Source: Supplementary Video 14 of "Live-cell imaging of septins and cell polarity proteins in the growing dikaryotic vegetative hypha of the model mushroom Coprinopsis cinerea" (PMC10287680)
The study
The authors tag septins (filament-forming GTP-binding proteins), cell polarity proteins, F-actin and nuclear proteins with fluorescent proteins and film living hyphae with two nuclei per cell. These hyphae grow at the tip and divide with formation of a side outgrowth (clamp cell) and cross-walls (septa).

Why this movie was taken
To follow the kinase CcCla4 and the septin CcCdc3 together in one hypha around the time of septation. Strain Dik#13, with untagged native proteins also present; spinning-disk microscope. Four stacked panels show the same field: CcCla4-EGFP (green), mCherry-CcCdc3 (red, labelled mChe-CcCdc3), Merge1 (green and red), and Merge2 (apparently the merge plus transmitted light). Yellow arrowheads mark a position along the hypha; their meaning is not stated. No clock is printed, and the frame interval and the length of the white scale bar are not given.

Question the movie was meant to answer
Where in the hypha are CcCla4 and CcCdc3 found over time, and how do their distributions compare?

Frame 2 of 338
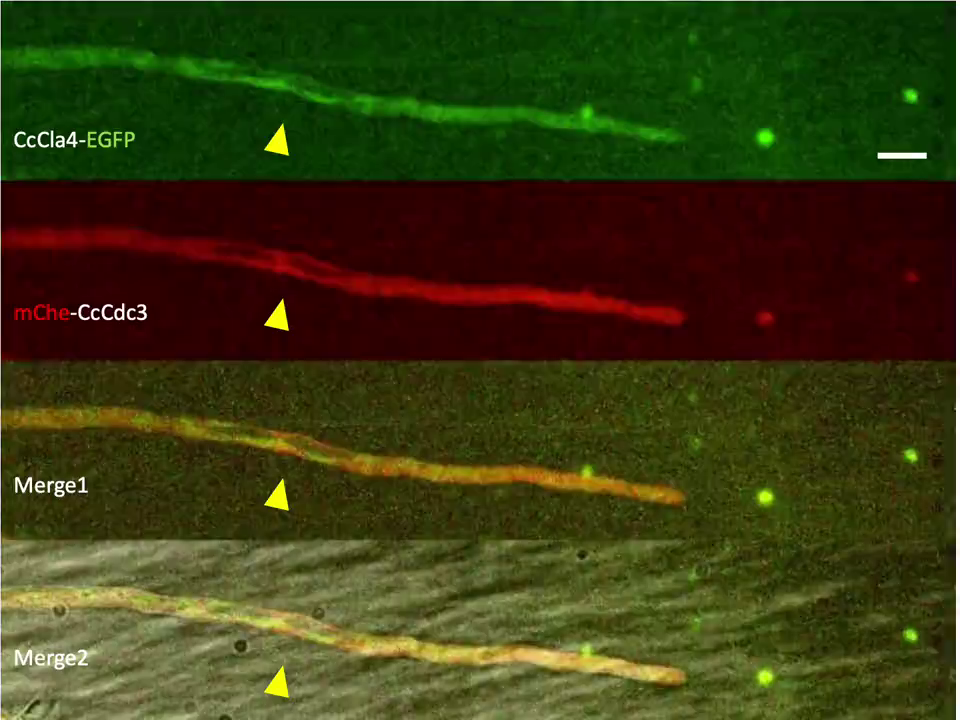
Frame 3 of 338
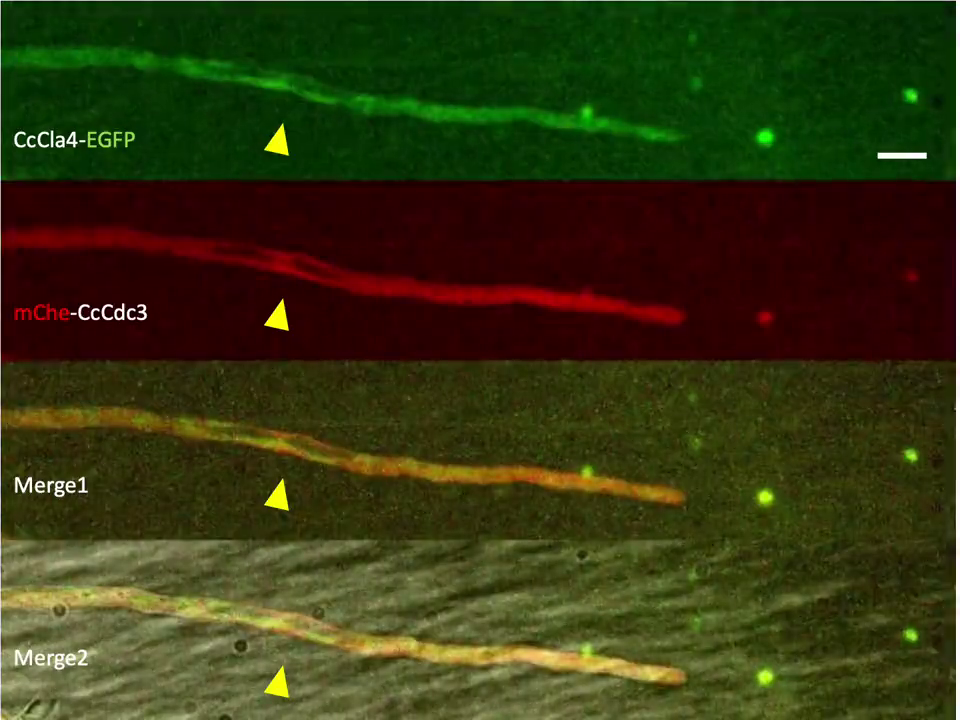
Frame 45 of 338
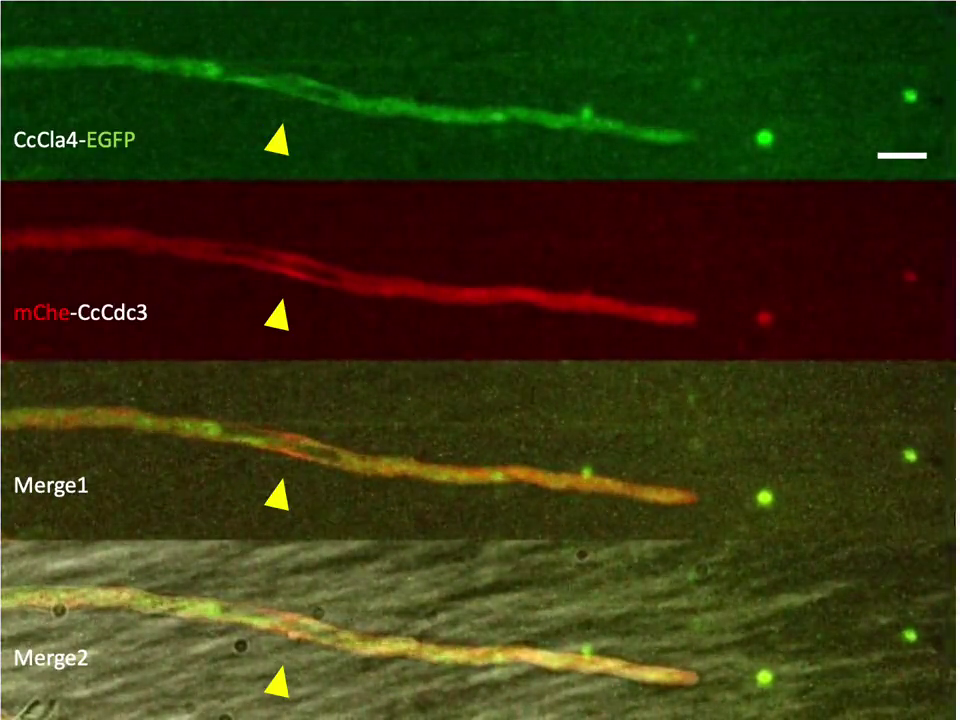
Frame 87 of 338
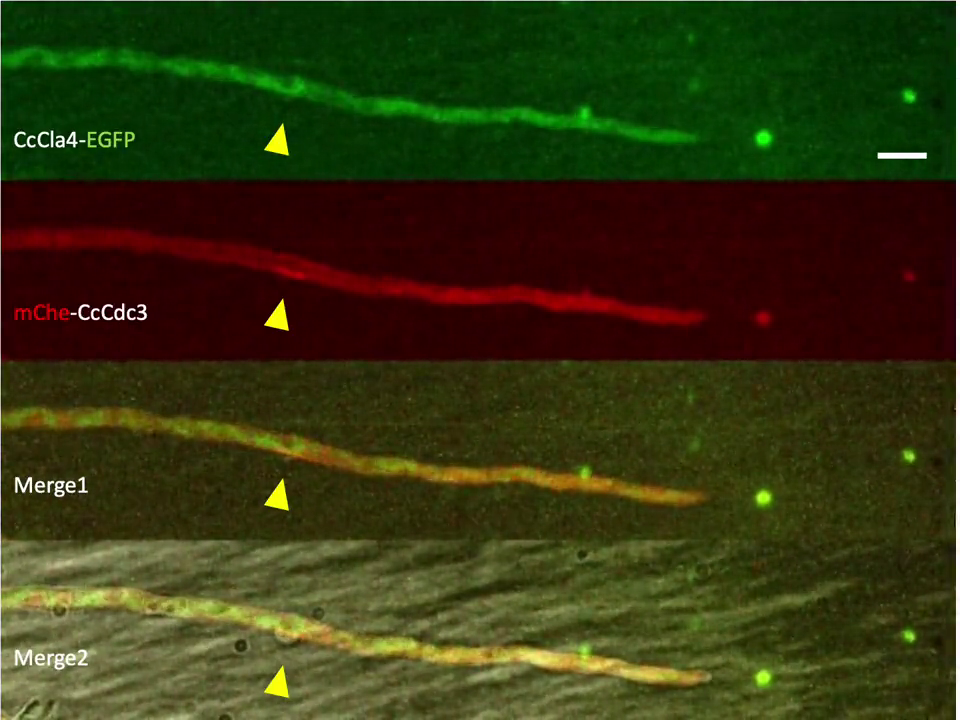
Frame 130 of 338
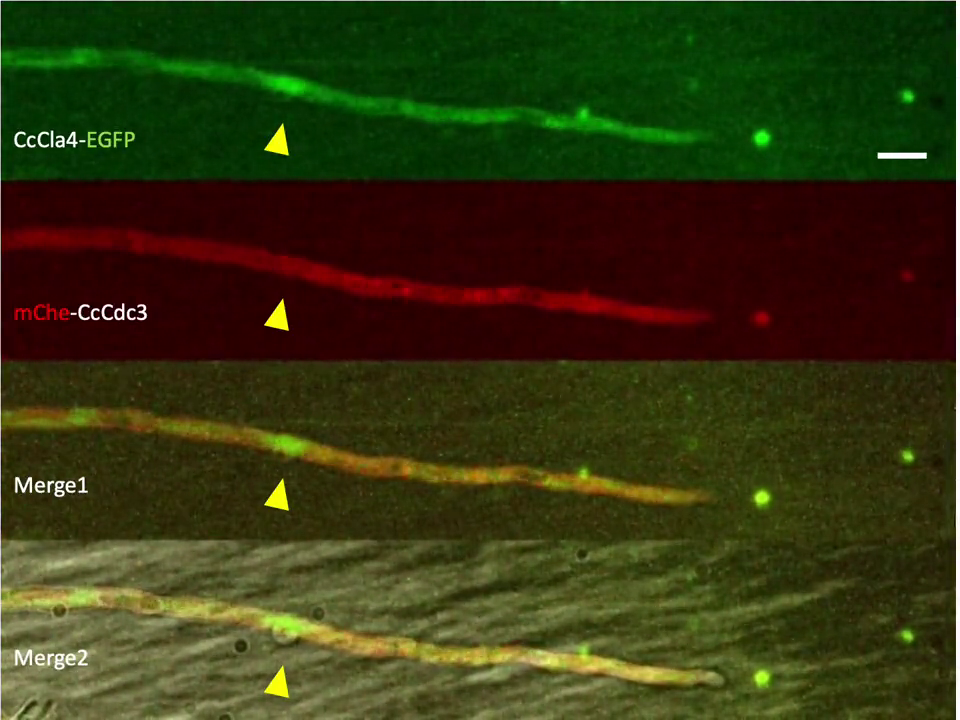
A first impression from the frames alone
CcCdc3 fills both presumed nuclei together within about a minute, whereas CcCla4 enters later and more slowly. Seen: both spaces exclude CcCdc3 until about frame 76 and are filled by about frame 80. CcCla4 leaves the apical one dim until about frame 97. Known: some basidiomycetes open their nuclear envelopes in mitosis. Inference: synchronous filling suggests coordinated permeabilisation of two unfused nuclei. The lag could mean a size-selective opening, CcCla4 tethered elsewhere, or a real nuclear role for septin subunits. It also offers a marker-free readout of mitotic entry.

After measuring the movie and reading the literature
Two fungal nuclei open as division begins
In one mushroom hypha, a cytoplasmic septin floods both paired nuclei within about a minute and a half as division begins, the tip-side one first, while a clumpy kinase signal follows later; the kinase delay was not seen in the one other division where it could be measured.

A dikaryotic hypha carries two nuclei that divide together beneath a new clamp cell. Here they appear as two dark, elongated spaces flanking the clamp site. The questions are whether the septin CcCdc3 fills both at once, and whether the kinase CcCla4 follows later. No nuclear marker or inert tracer is present in this hypha, so the cause is inferred throughout.

The title card gives 20 s per acquisition, and 187 of 338 file frames are distinct. The septin step is real: the apical space goes from 0.03 to 0.60 of its final level between frames 76 and 77, and the noisier subapical space is half full at about frame 79.5. Both fill within about a minute and a half, roughly 40 s apart. The red reference stays level and the panels register exactly.

CcCla4 lags in both spaces, by about 45 s and 75 s. The long delay to about frame 97 belongs only to the distal end of the apical space. There, green actually fell after red rose, from 54 to 35, so part of it is a dim zone moving outward and not an old void filling slowly.

The likely cause of the septin step is loss of the nuclear barrier. Dark nuclei vanished in three of three scored divisions with a cytoplasmic tag (Movies 14, 3 and 13), and nuclear SUMO1 vanished at the same stage in Movie 9. Septin shows no sustained enrichment above cytoplasm, so a nuclear septin role is not supported.

The lag appeared in one of two divisions. In Movie 13 CcCla4 fills the nuclei no later than the septin CcCdc12, whose signal is noisy, and the subapical nucleus opens first. In Movie 14 green is about twice as patchy and mobile as red. I therefore favour clumped, perhaps organelle-bound CcCla4, at about even odds. One measurement goes against it: ahead of the nuclei, Movie 13 green is not smoother (0.136 against 0.105). Size selection and exclusion from a spindle region remain open.

The main finding is already in the paper: the authors state that the dark area disappears during mitosis, infer that the envelope opened, and note that septins reveal nuclear shape; Fig 6 draws opened nuclei. Fig 5, the figure tied to this movie, does not show the entry. A partly open mitosis is known in another basidiomycete, Ustilago maydis. What remains new is a small timing detail from one hypha that failed its only repeat test.

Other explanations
1. Size-selective, partial opening (about 20% for the lag). For: tagged CcCla4 is 810 aa plus EGFP, tagged CcCdc3 441 aa plus mCherry, and the larger chain is slower here. Against: in Movie 13 CcCla4 is not slower than the smaller CcCdc12 (f651: 1.06 against 0.45), although red there is noisy (a spike to 0.82 at f621) and cortical. Septins may travel as larger oligomers (established knowledge). Untested: inert tracers of two sizes.
2. CcCla4 kept out of a spindle, chromosome or envelope-remnant area after opening (about 20%). For: the dim green zone moves outward and newly dims x 324-336 while red there rises. Against: not seen in Movie 13. Untested: tubulin or histone marker in this strain.
3. Nuclei leaving the optical plane, or vacuoles (about 5%). Against: red fills in place while green still shows the outline at f77, and re-forming, separating dark bodies argue against vacuoles. Untested: z-stack.
4. A nuclear role for septin subunits (about 3%). Against: red reaches cytoplasmic level (about 1.0) with no sustained enrichment.
5. Display scaling or compression (about 3%). Blocks exist in red, but a region-specific step in one channel is not a scaling change.

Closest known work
Nearest: PMC10287680 (opened; the source). Same organism, same vanishing of septin-dark nuclei, same inference. Left as new: only the 40 s stagger and the CcCla4 lag in one hypha, neither of which repeated as such.
PMC8129912 (opened, passages): review stating that pore disassembly starts at mitotic onset in the partially open mitosis of the basidiomycete Ustilago maydis; no dikaryon, septin or Cla4.
PMC10216430 (opened, passages): Dictyostelium, permeabilisation timed by loss of NLS-TdTomato from prophase; cites Aspergillus partial pore disassembly; other organism, opposite direction of flow.
PMC6392335 (search abstract only, not opened): Cryptococcus neoformans, Ipl1 reaches the nucleus upon envelope breakdown.
Six searches gave nothing on a Cla4 lag or on nucleus-to-nucleus timing in a dikaryon.

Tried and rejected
First crops missed the hypha, redone in checks. The first kymograph midline was wrong, replaced by a straightened hypha. Checks failed (missing module, memory). Duplicate frames were removed before timing. Movie 3 at f680-960 shows no void loss to time; its early division was used. Movie 7 shows only a merge and was not scored. Movie 13 red is too noisy and cortical for a firm entry time, and only every second file frame was decoded.

